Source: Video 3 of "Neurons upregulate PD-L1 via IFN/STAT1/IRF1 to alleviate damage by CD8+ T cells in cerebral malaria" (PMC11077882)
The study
The authors infect C57BL/6J mice with Plasmodium berghei ANKA to produce experimental cerebral malaria (ECM), and study how CD8+ T cells and neurons affect each other in the brain and in culture, including the roles of interferons and PD-L1.

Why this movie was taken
It is one of three live recordings of co-cultures. Cortical neurons from newborn mice were grown for about 2 weeks, then mixed with CD8+ T cells purified with magnetic beads from spleens of infected mice (days 5-8), at 2 to 5 T cells per neuron. The movie is a single greyscale transmitted-light view; no fluorescent marker is visible and nothing in the frames is labelled. The methods give one picture every 30 s for 4 h on an EVOS M7000; whether this clip covers all of that is not stated. No clock or scale bar is visible in the first and last frames.

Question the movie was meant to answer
How do the T cells and neurons behave over time when they share a culture?

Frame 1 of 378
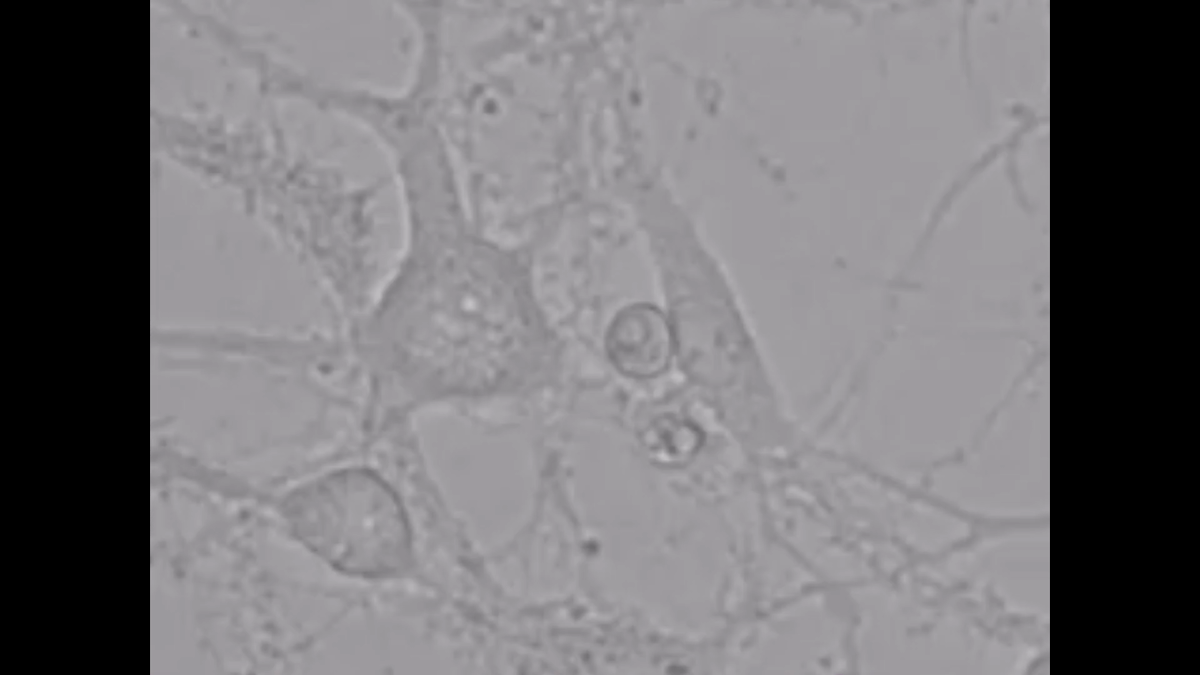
Cortical neurons, grown for about two weeks into a connected network, now share their dish with CD8+ T cells taken from spleens of infected mice. The largest soma, broad and angular with thick tapering processes, looks like a healthy neuron with dendrites still anchored. A spindle-shaped cell body lies beside it and a smaller pear-shaped one below, with thin neurites crossing between them. Some of the flat, granular material under them may be glial.

The compact round cell against the spindle-shaped neuron is probably a CD8+ T cell, judging by its size and smooth outline, since nothing is labelled. Its rounded form suggests it is not crawling at this moment. The smaller body just below it, with bright vacuole-like inclusions, could be a second lymphocyte, a dying cell or debris.

CD8+ T cells normally crawl over other cells, scanning MHC class I with their T-cell receptors; recognition makes them stop, and can trigger interferon-γ release or perforin and granzyme killing. Neurons usually carry little MHC class I, but interferons can raise it along with PD-L1, which restrains T cells. The movie can test whether contacts are brief or lasting, and whether neurons retract, swell or bleb. At this point the neurons look intact; one frame cannot show whether this contact involves recognition.

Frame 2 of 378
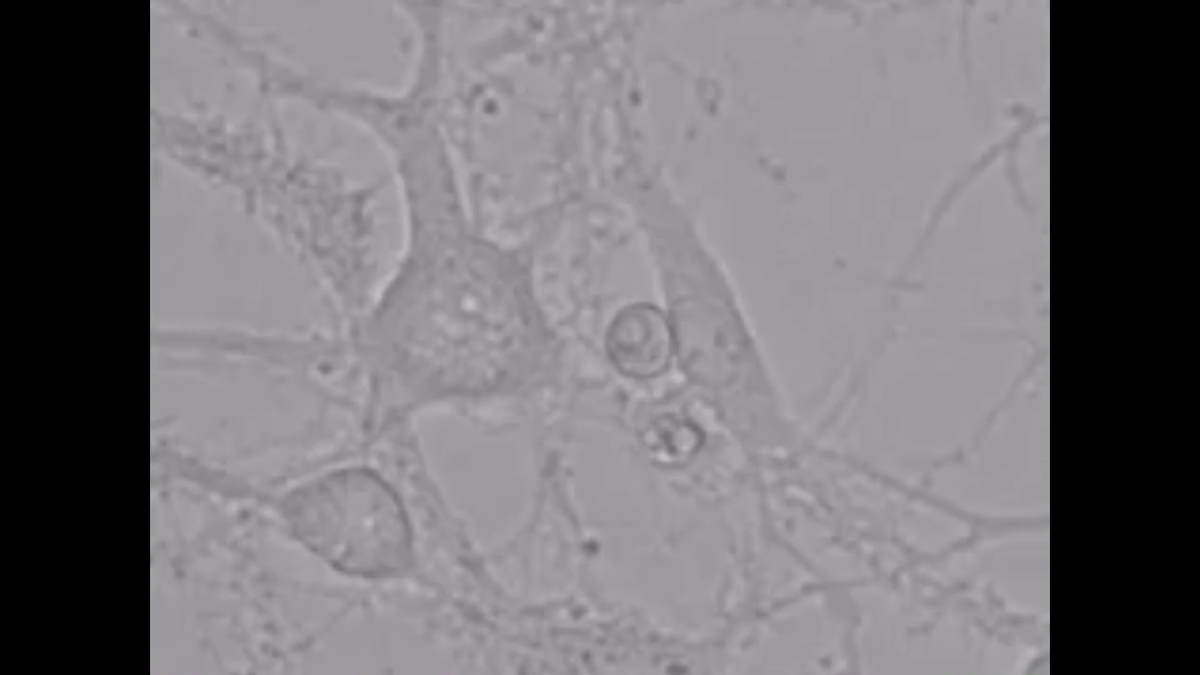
The co-culture did not visibly change over this single step. The probable CD8+ T cell stays round and pressed against the spindle-shaped neuron, with no leading edge or trailing uropod, and the contact neither widens nor loosens. The neurons keep their outlines and processes, with no blebbing or retraction.

The two images match so closely, down to the granules inside the large neuron, that the second may simply repeat the first. The stillness therefore says nothing yet about whether this cell can crawl. It could be held by adhesion or antigen recognition, or be a resting, poorly attached or unhealthy lymphocyte, and one step cannot tell a lasting contact from a pause. The vacuolated body below is also unchanged, so its identity remains open.

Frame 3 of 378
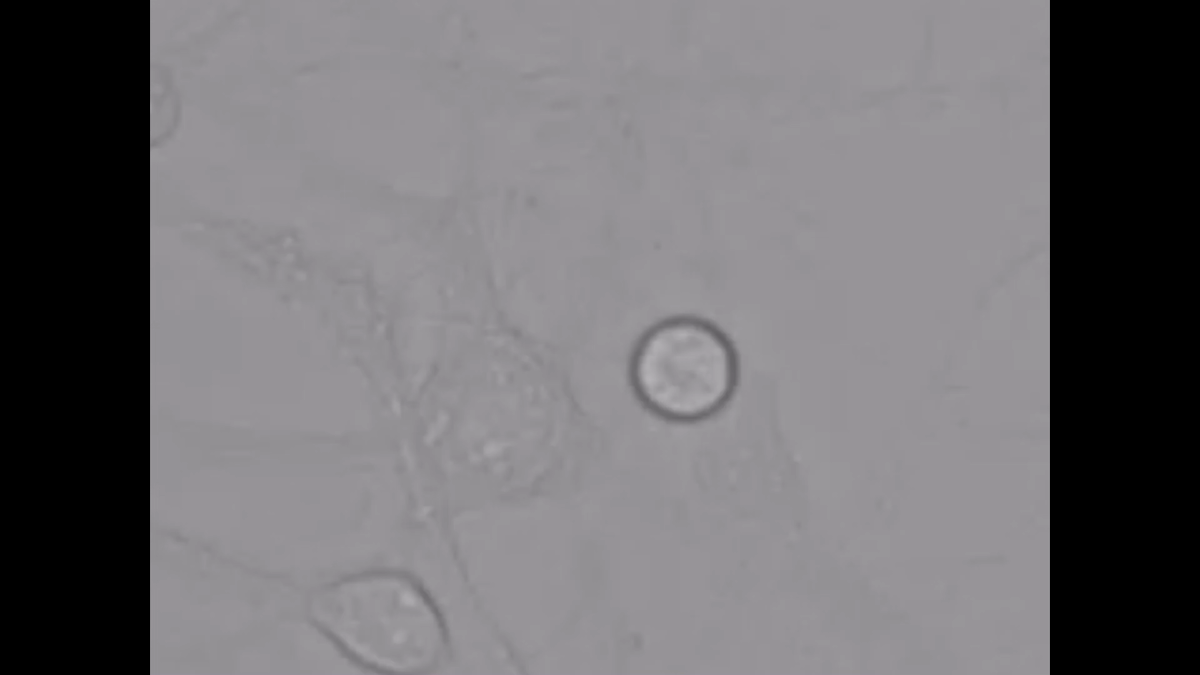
The neurons probably have not changed as much as this frame suggests. The large soma and the pear-shaped neuron shift together in the same direction, and fine neurites fade across the whole field. That fits a stage and focus jump, perhaps with a gap in time, so the fading is not evidence of degeneration. The pear-shaped neuron keeps its smooth outline and process, without blebs.

The round cell did not follow the neurons' shared shift. It now lies about a cell diameter from where that shift would have carried it, beside the spindle-shaped neuron's faint outline, where overlap cannot be judged. Either the probable T cell moved or came loose, or this is another rounded cell resting above the network. Its apparent diameter is about half again larger, which would mean roughly a threefold volume gain, so defocus or a different cell is likelier than swelling.

The vacuolated body also disappears, but across such a jump its loss cannot be read as death or clearance.

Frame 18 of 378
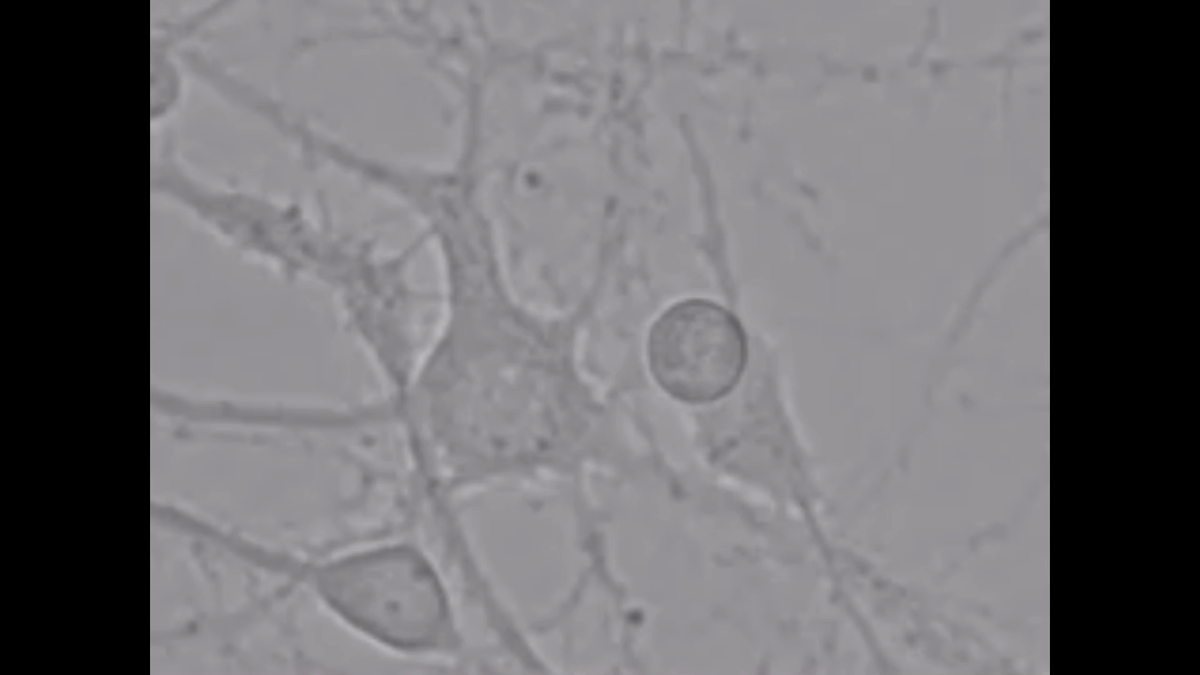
The neurons keep their somata and main processes: as focus returns, branches and fine neurites reappear without beading or blebs, so the fading was optical, not degeneration. One difference from the first two frames persists in focus. The spindle-shaped neuron's broad upper shaft is now a process only about a third as wide. That change lies across the jump, so remodelling, retraction or a flat overlying cell that has rounded up could each explain it.

The probable CD8+ T cell stays round, with no leading edge or uropod, and shifts only about a seventh of its diameter relative to the network, toward the spindle-shaped neuron. That is slow for a crawling T cell if frames are 30 s apart, and passive drift or rocking on a weak attachment could produce it. It overlaps that neuron's upper edge, although overlap in this projection does not prove membrane contact. No flattening or spreading of the kind expected at a firm synapse is visible.

The cell remains larger than in frame 1 even in better focus, so defocus alone cannot explain its size. Since the vacuolated body is also missing, frames 1 and 2 probably come from another time, with a different or less swollen cell. At roughly half the large soma's width, an activated lymphoblast is plausible.

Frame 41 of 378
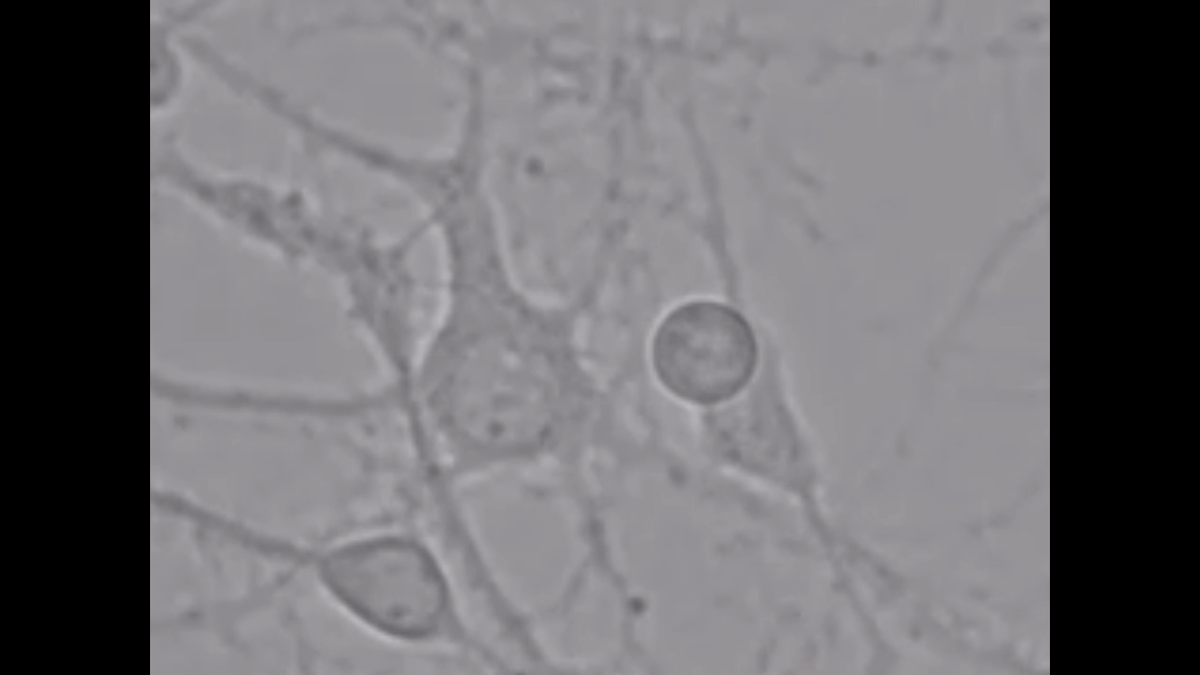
The probable CD8+ T cell stays at the spindle-shaped neuron without actively crawling over it. Relative to the neurites, it creeps only about a seventh of its diameter toward that neuron's soma and remains round, with no leading edge or uropod. If frames are 30 s apart, this interval lasts about 11 minutes, enough for a typical migrating T cell to cover several cell lengths. A lasting, low-motility association now fits better than a brief pause, but antigen arrest, weak adhesion and poor health remain possible.

The neurites drift slightly together, and a rounded body at the edge of the field goes with them, but the probable T cell does not. It is therefore probably held loosely, or sits slightly above the network, and may be shifting passively.

The neurons remain intact. The large neuron's round nucleus becomes clearer, probably through refocusing, and a fine bridge between its thick process and the neighbouring granular process persists. Neither neuron nor process shows blebs or beading, so the contact has caused no visible injury.

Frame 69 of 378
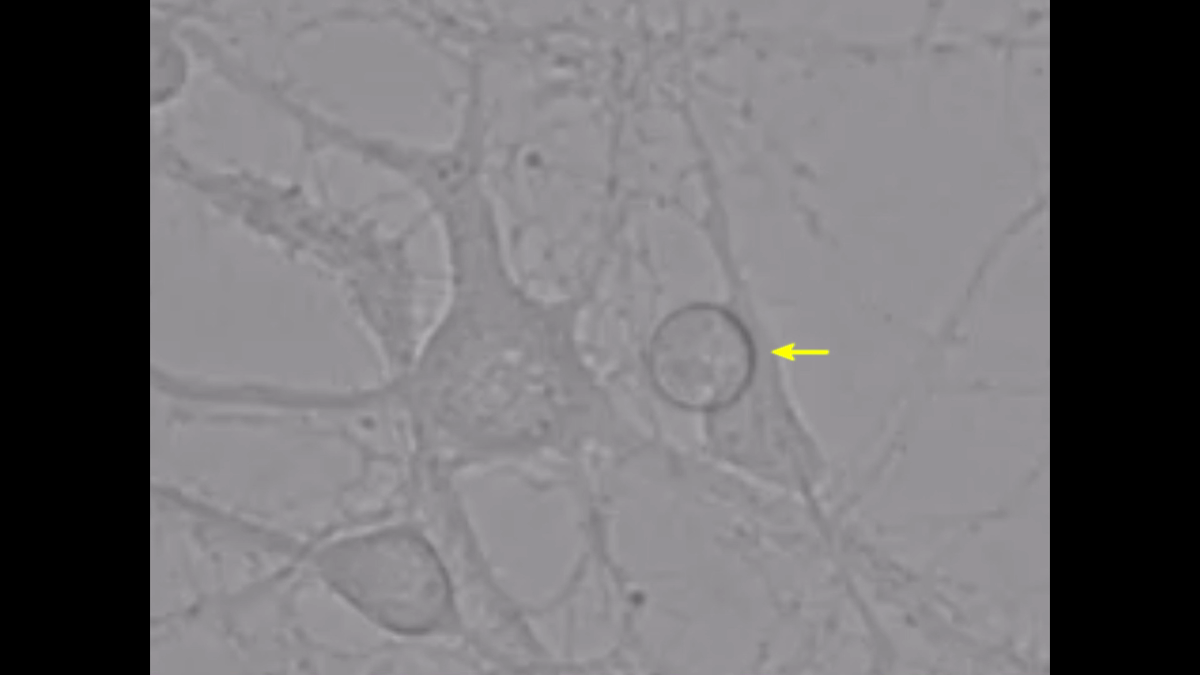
The probable CD8+ T cell most likely keeps its contents while the focal plane moves. It stays dense and bright-rimmed at first, then fades over the later part of the interval to a pale, mottled disc, which on its own would resemble a perforated cell leaking cytosol. However, the separate pear-shaped neuron pales in step with it, the large neuron's nuclear outline blurs and fine fibres elsewhere sharpen, which lysis of one cell could not cause. The cell's apparent diameter grows by less than a tenth, as a defocused edge can, and it shows no blebs or shrinkage of the kind expected in classical apoptosis. Contrast alone cannot show that it is healthy.

The cell remains round over the spindle-shaped neuron and creeps only about a seventh of its diameter toward that soma, mostly early. This extends the low-motility association without showing antigen recognition. An arrow now marks it, so the authors consider it important, but this does not identify it. The neurons keep their shapes and main processes, with no visible injury.

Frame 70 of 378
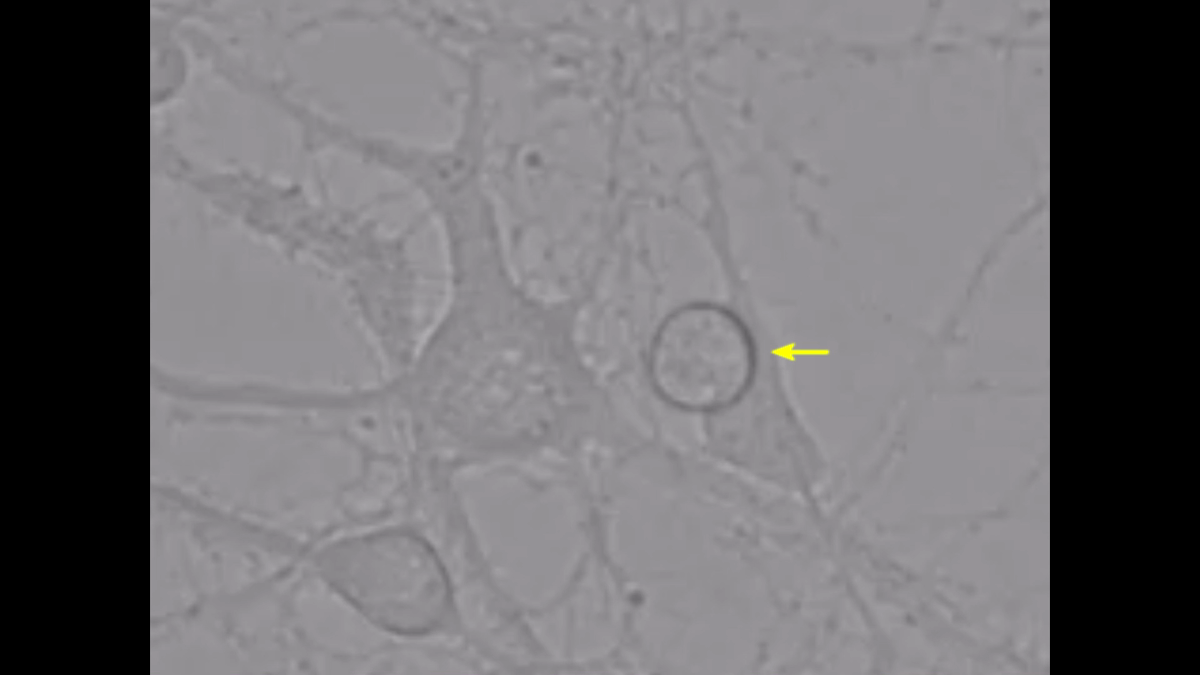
The co-culture did not visibly change in this step; the focal plane moved slightly further. The probable CD8+ T cell pales a little more and its rim becomes darker and more continuous, but the pear-shaped neuron pales by a similar amount, so the change is not confined to the round cell. The brightest inner lump keeps its place, which argues against the cell rolling.

The stronger outline shows that the cell boundary persists, not that the membrane is sealed. The diameter stays the same within the thickened edge, so there is no swelling, bursting or apoptotic shrinkage here.

The cell remains round and in place over the spindle-shaped neuron. Neither that neuron nor the larger one blebs or retracts.

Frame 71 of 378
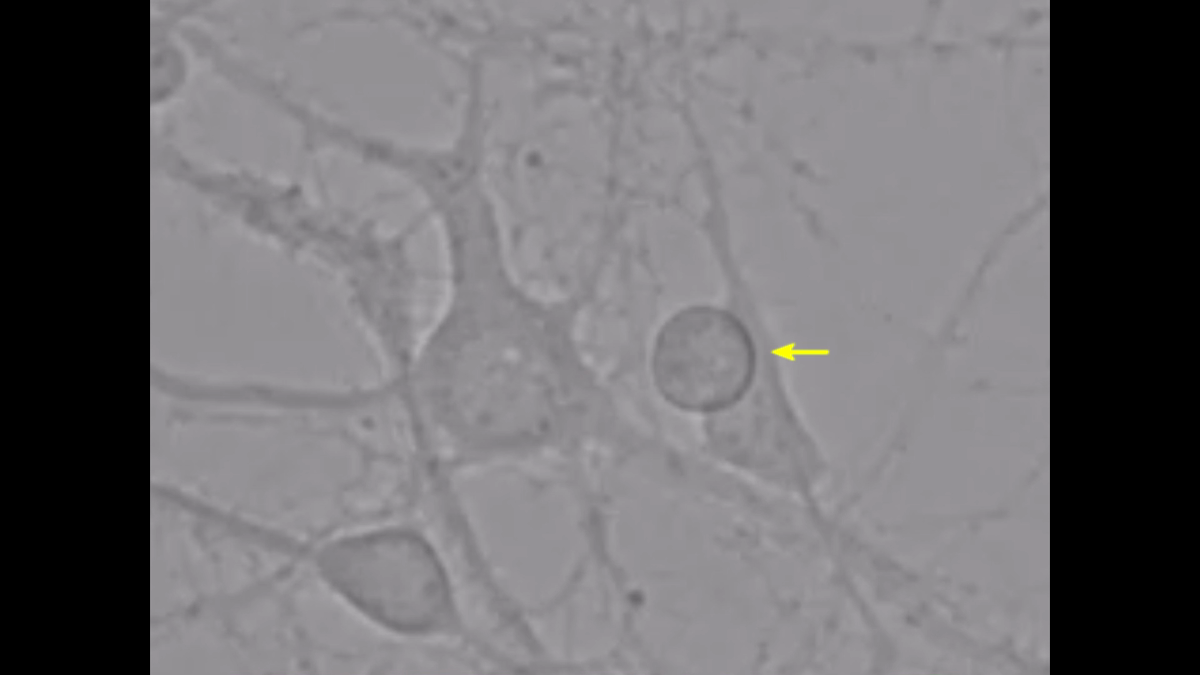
The probable CD8+ T cell has kept its density through the pale phase. Its interior turns from pale to an even grey in this single step, just as the pear-shaped neuron darkens, the large neuron's nuclear outline clears and the process running below that neuron sharpens. A cell that had leaked its cytosol would not regain density along with its neighbours, so lysis is now unlikely and the ghost-like look was mainly optical. Contrast alone cannot prove that the membrane is sealed or the cell healthy.

The cell keeps essentially the same place over the spindle-shaped neuron, round and without a leading edge or uropod, and its apparent edge narrows slightly as focus returns. The low-motility association therefore continues, its cause still unresolved. The neurons' somata and processes remain smooth and continuous, with no sign of injury.

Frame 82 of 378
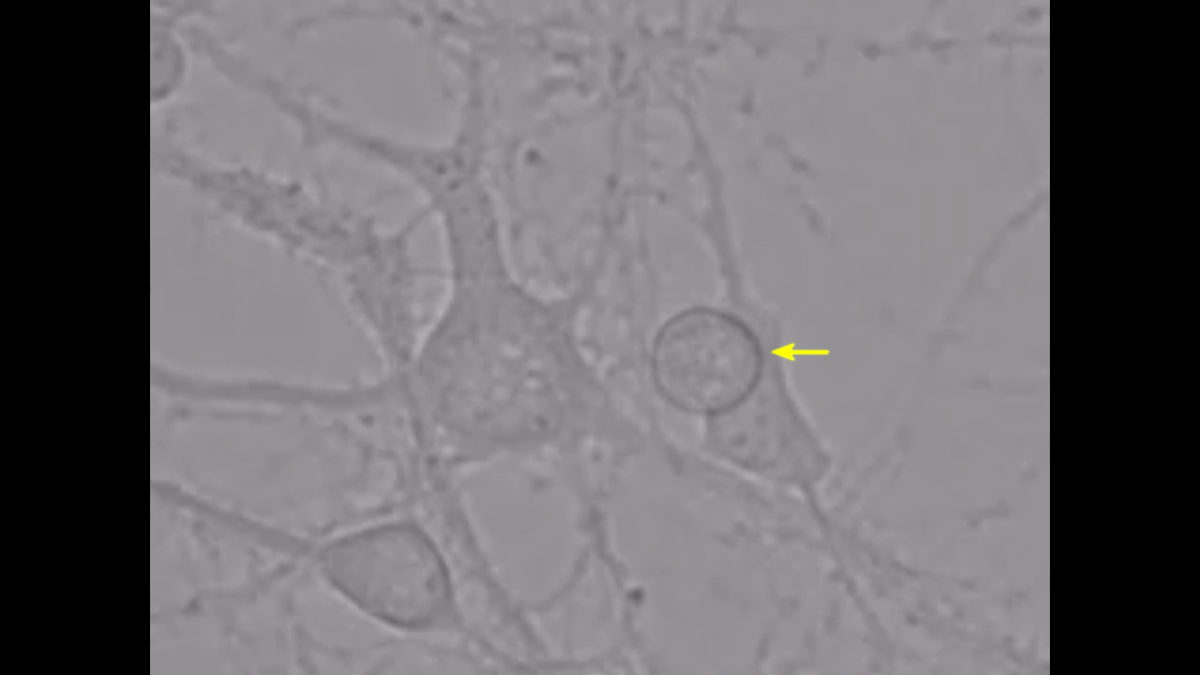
The probable CD8+ T cell stays round and in place over the spindle-shaped neuron, so the low-motility association continues, with no leading edge, uropod or spreading. The cell first becomes dense and bright-rimmed, then pales gradually to a mottled disc with a thin dark outline. Having already regained density after an earlier pale phase, it is more likely passing through focus again than leaking cytosol: the pear-shaped neuron also pales, and granules in the large soma become more distinct.

The round cell looks about 5-8% wider than when it was dense, but it is no wider than it was in the last pale phase. The widening therefore follows focus, and water entry through failing pumps or opened channels is not needed to explain it.

The spindle-shaped neuron's soma and inner granules become clearer, probably also through focus. None of the neurons blebs, beads or retracts, so the lasting association still shows no visible cytotoxic effect.

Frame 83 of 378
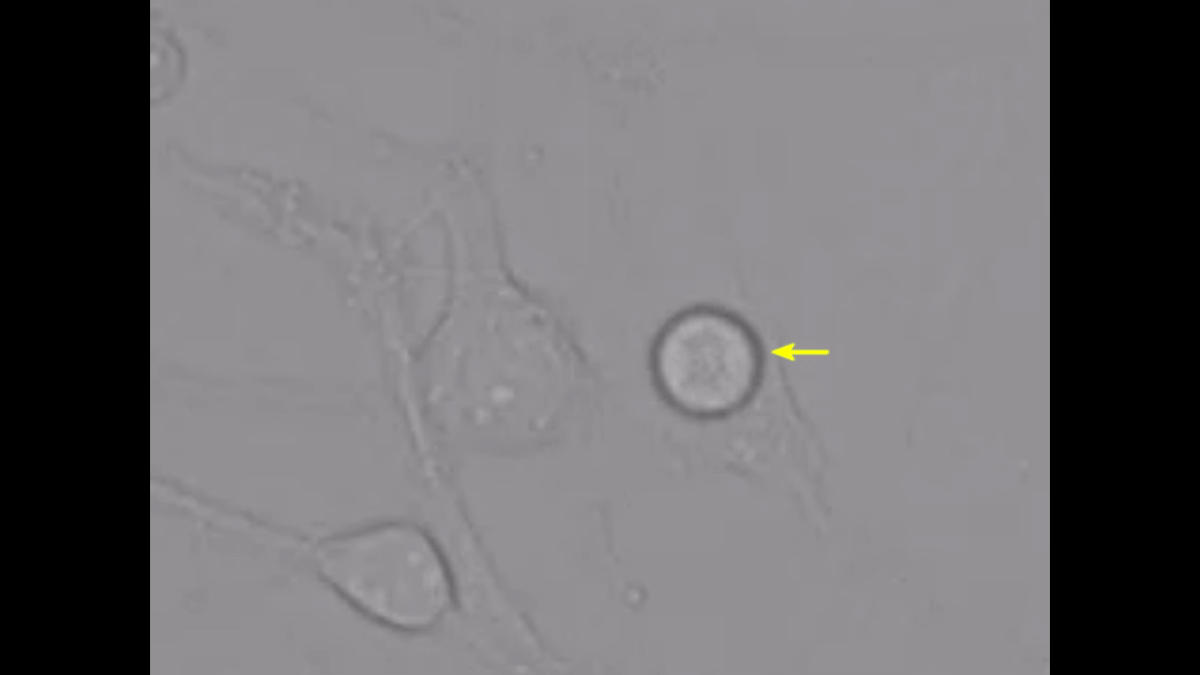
The co-culture most likely did not change in this step; the focal plane jumped. Fine neurites and the large neuron's branches vanish across the whole field at once, while the somata stay in place, so this is not retraction. A small dark varicosity or particle on a neurite below the large soma turns bright-centred, the contrast reversal expected from refocusing.

The probable CD8+ T cell reverses too, becoming a bright disc with a thick dark rim. A rounded cell denser than the medium bends light like a lens, so this favours a cell that still holds its cytosol over an emptied ghost, though it does not prove viability. Its outer diameter hardly differs from the last frame, though the thick rim makes this a poor test of size.

The cell remains round over the now faint spindle-shaped neuron, without spreading or crawling. The pear-shaped neuron's outline is smooth, and bright spots in the large neuron's nuclear region may be nucleoli. No injury is visible, but the lost neurites cannot be judged here.

